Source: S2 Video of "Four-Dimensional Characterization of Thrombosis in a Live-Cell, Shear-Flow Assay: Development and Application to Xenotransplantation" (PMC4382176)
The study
The authors grow confluent pig aortic endothelial cells in microfluidic channels, perfuse them with blood at 5 dynes/cm2 and 37°C, and measure clotting on the cell surface, for use in pig-to-human transplantation research.

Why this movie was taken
It shows the wild-type pig endothelium (cell line 14259) perfused with heparinized human whole blood. Calcein-AM labels platelets and leukocytes in the blood; the endothelium is not labelled. One 100x field at the proximal end of the channel was imaged by fluorescence every 30 s for 50 min (100 ms exposure). Each image was then turned into an ImageJ 3D surface plot: x and y are position in the field (axis units not stated, probably pixels); height and colour appear to follow fluorescence intensity (bar 0 to above 240, black-blue-purple-red-orange-yellow-white), so z is not a directly measured height. Single panel; no clock, scale bar or flow direction is printed.

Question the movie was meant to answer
How does the labelled blood-cell signal on the endothelium change in area, height and position over the perfusion?

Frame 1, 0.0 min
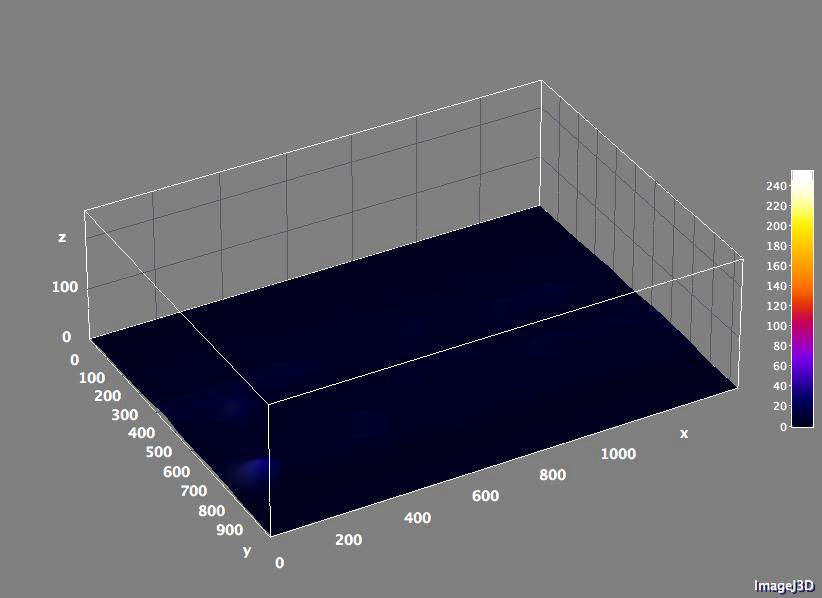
The system is a living vessel wall rebuilt in a channel: a confluent sheet of wild-type pig aortic endothelial cells with heparinized human whole blood flowing over it at a low, vein-like shear. Healthy endothelium normally keeps platelets quiet by releasing nitric oxide and prostacyclin, degrading ADP and supporting thrombomodulin and heparan sulfate anticoagulation. Across species this protection is known to falter. Human antibodies bind pig glycans such as αGal and fix complement, which activates the endothelium; pig von Willebrand factor can engage human platelet GPIb directly, and pig thrombomodulin activates human protein C poorly (PMC11705208). Heparin restrains thrombin and factor Xa, so any build-up here would probably lean more on platelet adhesion and antibody or complement injury than on full coagulation.

Platelets and leukocytes trap calcein once their esterases cleave it, so signal reports labelled blood cells, while the pig cells and any fibrin stay unseen. Peak height is brightness, not thrombus thickness. The endothelium does not fill the plotted square: the flat recording of this same field shows the channel's side walls, so the outer quarter or so at low y and at high y lies outside the blood.

At the start, the endothelium holds almost no labelled cells: the surface lies near zero, with one weak mound and a few fainter patches. The mound sits at the high-y side wall, where flow is slowest. It may be a small group of adherent or slowly moving cells; only persistence will tell.

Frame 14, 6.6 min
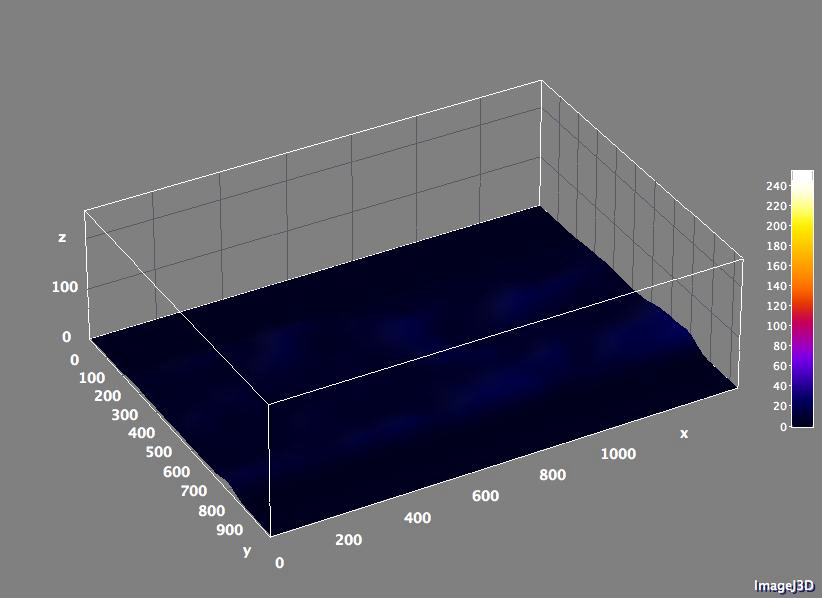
The endothelium has begun to hold human blood cells, sparsely and at scattered sites. Low patches of calcein signal appear within about 2 to 3 min and stay in the same places through 6.6 min, as expected if cells are sticking rather than drifting by. In the flat recording of this field each patch is a carpet of tiny separate dots with a sharp border, probably single platelets spread one layer deep. The strongest has built up at the high-x edge of the field. All remain dim, roughly 15 to 30 on the scale, so this is early adhesion, with no large aggregate. A brief brightening in mid-field at 5.6 min is a set of streaks along the channel, drawn by cells carried past in the flow during the exposure.

The carpets do not simply follow the flow: one curves across the channel, another hugs the high-y wall. Such patchiness suggests that endothelial cells differ in exposed von Willebrand factor, in antibody and complement injury, or in how well they cover the matrix beneath, none of which is visible here. The mound at the start moved toward low x along the side wall and was gone by 1 min, so it was transient cells, not a founding thrombus.

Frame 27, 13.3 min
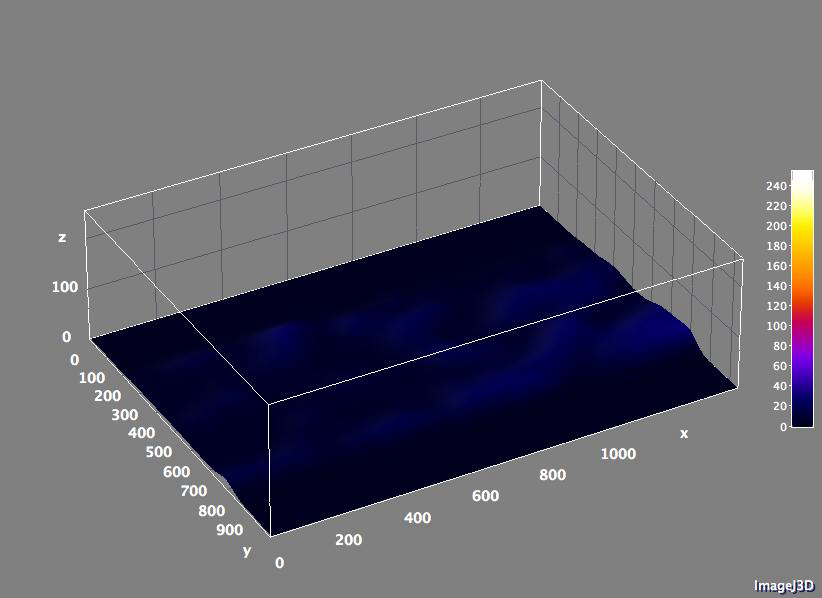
The adherent human cells are gaining company, both where they already sit and on a new strip of endothelium. The early patches keep their positions while their calcein signal slowly strengthens. Toward the high-x end a diagonal strip is newly settled: from about 7.7 min scattered single dots appear along much of its length, well ahead of the older patch it joins, and by 13 min they have filled in while the ground on either side stays bare. Recruitment by attached cells would explain the thickening of old patches, since activated platelets are known to recruit others through ADP and thromboxane, with fibrinogen or von Willebrand factor bridging their αIIbβ3 integrins. The strip's sharp borders and scattered filling favour something local in the endothelium, probably a stretch that has become activated or has uncovered its matrix.

The brightest event is only traffic. At 7.1 min a streak near 60 crosses the high-x half, and others follow at 9.2 and 10.2 min toward low x; each lies along the channel, spans about a third of the field and is gone within 30 s. These are labelled cells or small clusters carried past, not captured. Lasting signal remains low, about 20 to 35, and much of the surface is still nearly bare: build-up is gradual, with no sign yet of runaway thrombosis.

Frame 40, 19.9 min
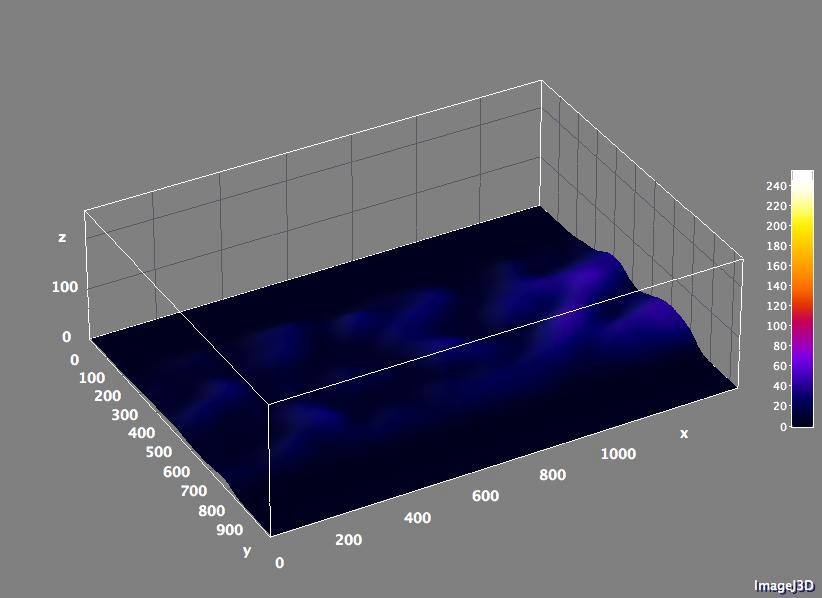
The human cells attached toward the high-x end are now consolidating: their neighbouring deposits read as one branched ridge, and the signal there and at the edge rises to roughly 50. Gain was slow until about 15 min, then roughly doubled in pace from about 16 min, while the older sites kept their places. That acceleration fits platelets recruiting platelets, probably through ADP, thromboxane and αIIbβ3 bridging, although rising endothelial activation or more leukocyte capture could do the same.

A far brighter object, near 100, crosses the low-x end at 17.9 min and is gone in the next image 30 s later. It is drawn out along the channel over about a third of the field, so it was a bright cell or small aggregate moving with the flow, not one held by the wall and then torn off. It shows that brighter, possibly clustered, cells are now in the passing blood. The dim patch beneath its path was already present by 16.8 min and persists through 19.9 min, so it attached independently. Fainter mid-field and low-x patches also strengthen: dim carpets cover about a third of the channel floor by 19.9 min, but bare endothelium remains between deposits.

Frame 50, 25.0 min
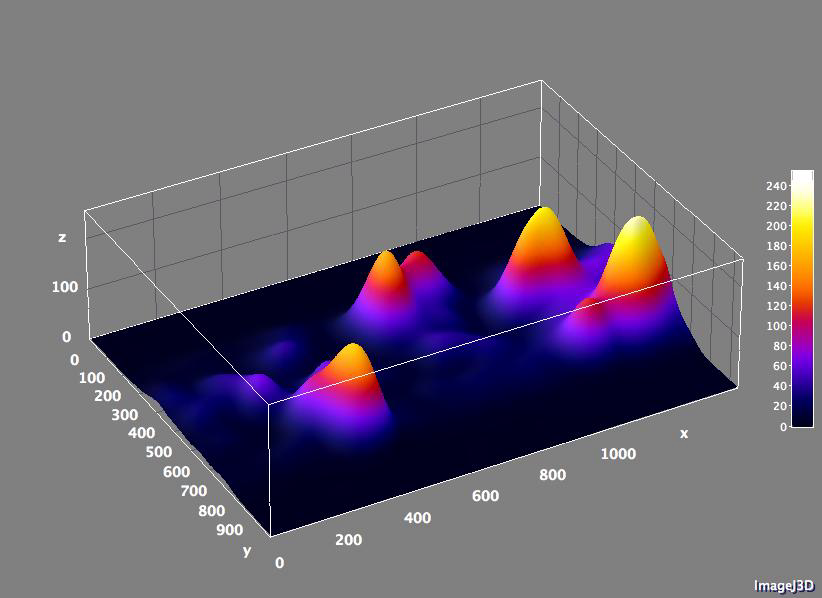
The endothelium has shifted from gradual build-up to sudden, lasting capture of bright human cells or clusters. At the low-x end, a mass of about 180 to 200 appears by 20.9 min beside the old dim patch and stays put through 25.0 min, unlike the cells that streaked past at 17.9 min. The high-x edge deposit gains a peak above 200 by 21.9 min, and another arrives beside the ridge by 24.0 min.

Arrival within one 30 s interval, followed by little change, suggests attachment of preformed aggregates, platelet–leukocyte clusters or bright leukocytes more than platelet-by-platelet growth. The mid-field pair differs: it emerges on earlier patches at 23.0 to 23.5 min, and one member then climbs from roughly 70 to above 150, so stepwise recruitment probably continues there.

Most captures lie on or near earlier deposits: about 60% of the bright area sits on the dim carpets, against about 35% expected by chance. Activated platelets or injured endothelium may make those sites stickier, and integrin or selectin bonds could now resist the shear. A curved streak at 24.0 min, gone 30 s later, is a labelled cell in motion, so labelled traffic continues and much endothelium remains nearly bare.

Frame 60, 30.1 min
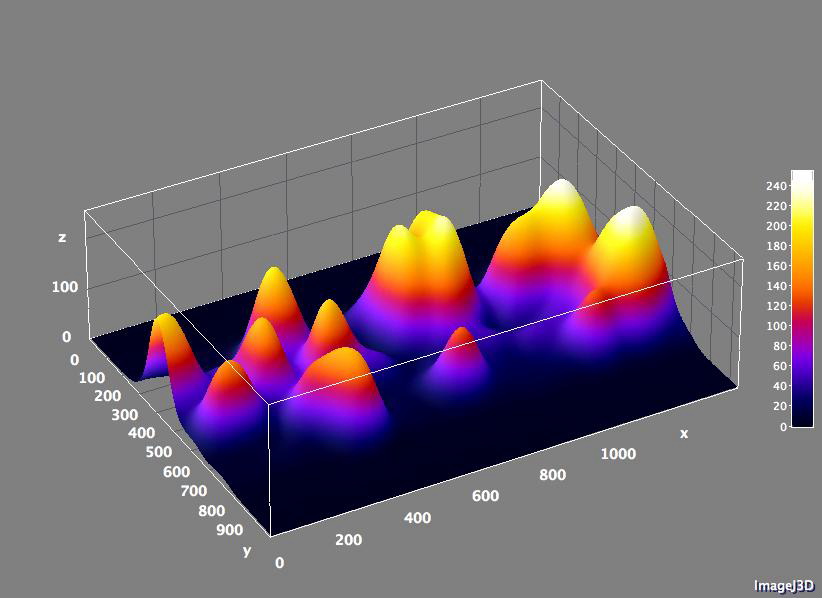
The human cells have moved from a few isolated captures to growth at many sites at once, and every main deposit holds against the flow. In the low-x half, faint patches sharpen into peaks near 100 by 26.0 min, then climb over minutes to roughly 140 to 200. The low-x edge deposit rises from about 40 at 26.5 min to near 190. These climbs favour stepwise recruitment over the preformed-cluster arrivals stressed at 25.0 min, probably through platelet ADP, thromboxane and αIIbβ3 bridging; leukocyte capture could add to them.

The mid-field pair gains a third member that catches up by 28.6 min, after which the trio levels off near 220. The high-x deposits widen and pass 240, close to the scale's ceiling, so further growth there may be hidden. The older low-x mass lengthens without brightening.

Near-simultaneous growth at separate sites suggests a shared trigger, perhaps spreading endothelial activation or more activated platelets in the blood. About a quarter of the channel floor is now under bright signal and dim cells bring the total to about half. Bare endothelium remains between deposits; the empty margin at high y is beyond the side wall, so it says nothing about resistance to adhesion.

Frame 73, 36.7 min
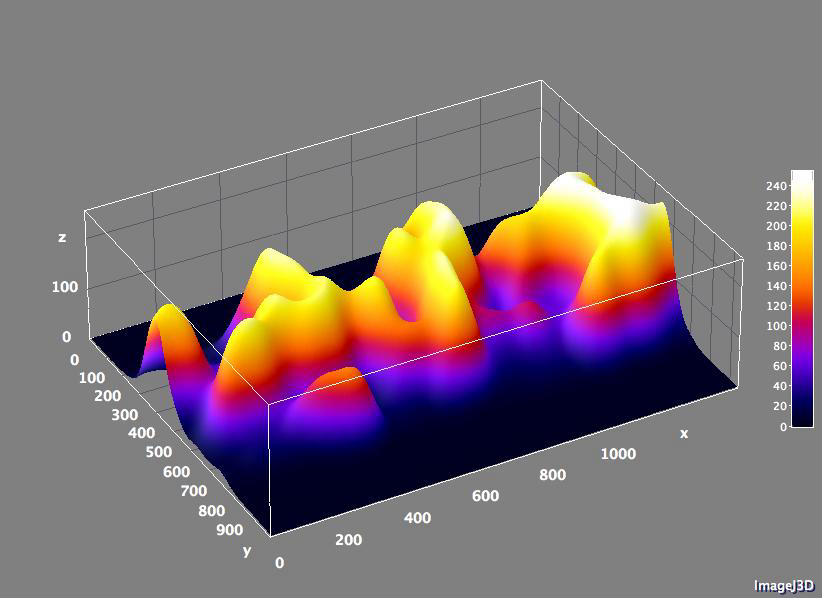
Neighbouring deposits are now fusing into larger masses on the endothelium, mostly by filling the gaps between them. The two high-x deposits join by about 31 to 32 min into a plateau above 240, where the ceiling may hide further gain. In the low-x half, separate peaks climb past 200 and merge by about 34 min; a new deposit then grows beyond them, bridging toward the mid-field trio by 36.7 min. This gradual infilling fits platelets recruiting one another, probably helped by slowed flow and trapped ADP and thromboxane in the sheltered gaps, though blurred light from bright neighbours would exaggerate bridging.

One join is abrupt. Between 36.2 and 36.7 min a mass near 220 fills the space between the trio and a smaller deposit that had stood on its high-y side since about 27.6 min, uniting them. A preformed cluster was probably caught between the two.

The older low-x mass instead dims steadily, from about 160 to 130, and its solid core breaks into grains. Its neighbours brighten, arguing against uniform bleaching; cells may be detaching, or procoagulant platelets leaking calcein. By 36.7 min bright signal covers over 40% of the channel floor, most thinly along the two side walls, where the bare strip is partly real and the margin beyond is outside the channel.

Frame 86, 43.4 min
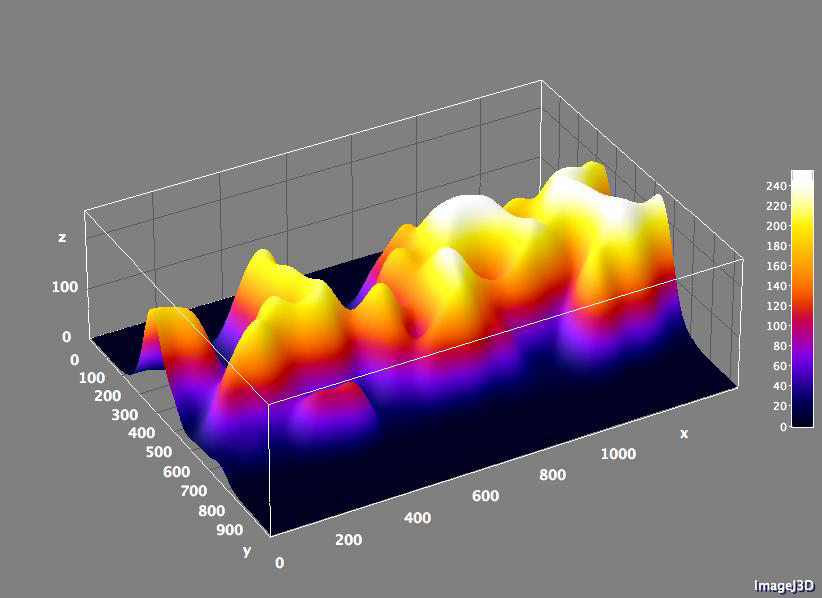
The human cells now link the mid-field and high-x deposits into one nearly continuous mass along x. Little changes until about 40 min. Then, within some 2.5 min, a broad dome above 240 forms on the high-x side of the trio, and a small gap deposit climbs from about 100 to near 200. In the flat recording, a finger of the high-x deposit breaks up as the dome spreads into its place. So the join probably combines rearranged cells from both flanks with newly captured aggregates and local recruitment.

The trio's low-x members dim to about 170 as the dome grows, and the valley beside them deepens by 43.4 min. A landmark inside the trio's core stays in place while its low-x arm thins and frays, so the group is not sliding bodily toward high x: cells are being lost on one side while others join on the other.

Elsewhere the low-x edge deposit broadens and a peak emerges at the far high-x corner. The older low-x mass keeps fading, to roughly 110, so turnover accompanies growth. About half of the channel floor now carries bright signal, least along the side walls, so local differences in adhesion or in delivery of cells persist.

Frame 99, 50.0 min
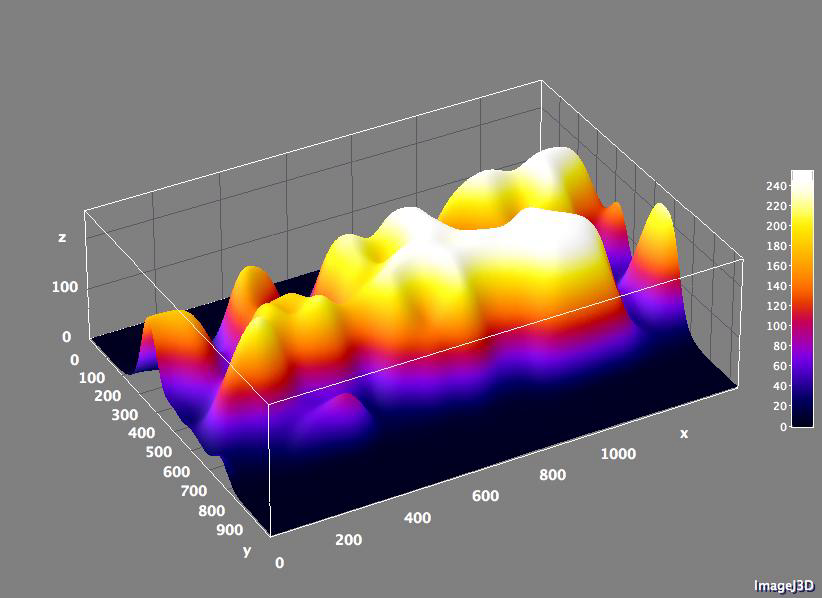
The attached human cells now behave like one cohesive but shifting mass, still held on the pig endothelium yet yielding to the flow. Between 44.4 and 48 min, fastest from about 45 to 47 min, the high-x body above 240 slides toward low x by about 7% of the field's length, while a valley near 60 opens behind it and isolates the edge peak. Its front and rear edges move the same distance and its lobes keep their shape, so this is bodily sliding; contraction would draw the edges together, and loss with recapture would not preserve the shape. It nearly stops by 48 min, when it runs into the mid-field group; that group then shifts toward low x and high y by 50 min and the pit beside it fills from about 100 to 160.

Low x is probably downstream: in the companion movie of GalTKO endothelium, lacking αGal, loosened clumps also travel toward low x. Platelet bridges evidently hold the mass together better than its anchors hold it to the wall, at least briefly.

Growth is not universal: a low-x peak falls from about 200 to 150, and the older mass fades to roughly 90. By the end, about 80% of the channel floor carries some labelled signal and nearly 60% is bright; the empty high-y margin is outside the channel.

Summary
Wild-type pig endothelium progressively captured human blood cells from heparinized flow. Until about 15 min, dim carpets of tiny cells, probably single platelets, settled in sharply bordered patches and slowly gained company, with lasting calcein signal below 50; brighter flashes at 5.6, 7.1, 9.2, 10.2 and 17.9 min were cells streaking past. Recruitment quickened from about 16 min, and between 20 and 25 min bright cells or clusters attached abruptly, often on earlier sites. From 26 min many deposits climbed together; from about 31 min they fused, and by 43 min the mid-field and high-x deposits were nearly continuous. From about 44 to 48 min the high-x mass slid toward low x and a valley opened behind it, while some deposits faded.

This course fits adhesion followed by platelets recruiting platelets, probably through ADP, thromboxane and αIIbβ3, with cluster capture adding steps. Known pig–human mismatches, including antibody and complement attack and pig von Willebrand factor binding GPIb (PMC11705208), could start it, but the movie shows neither these molecules nor fibrin, and does not separate platelets from leukocytes.

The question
The movie answers partly. In the flat recording of the same field, bright signal covers essentially none of the channel floor until 20 min, then about 11% at 25.0 min, 27% at 30.1 min, 44% at 36.7 min and 58% at 50.0 min. Peak signal rises from near zero to roughly 20–35 at 13.3 min, then above 200, reaching the scale's ceiling by about 30 min. Early sites mostly persist and seed the first bright deposits, but from about 44 min the high-x mass shifts toward low x, probably downstream. The empty margins at low and high y lie outside the channel walls. Height is brightness, so thrombus thickness is not answered, and late growth may be hidden by saturation. In the companion GalTKO movie, bright signal starts later and never exceeds about 10% of the channel, which suggests αGal matters; one field of each cannot prove it.

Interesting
First, bright deposits begin on dim early carpets: about 60% of bright area lies on them at 22–25 min, against about 35% by chance, and the link is lost by 50 min as masses spread. The carpets' sharp borders suggest local endothelial activation or gaps baring matrix. I am fairly sure of the pattern, unsure of the cause. Staining for pig von Willebrand factor, collagen, IgM and C3/C5b-9 would test it.

Second, the high-x mass slides by about 7% of the field's length in under 4 min, front and rear edges together. I am confident it slid; what loosened it, drag on a growing mass or failing anchors beneath, is unknown. Sparse platelet labelling with stepped shear, and imaging of the endothelium underneath, would separate these.

Third, the older low-x mass fades from about 180–200 at 21–25 min to roughly 90 at 50 min while neighbours brighten. Cells may detach, or procoagulant platelets may leak calcein. I am confident of the fading, not its cause. Annexin V with a stable CD41 label, a CD45 label and confocal stacks would distinguish them.

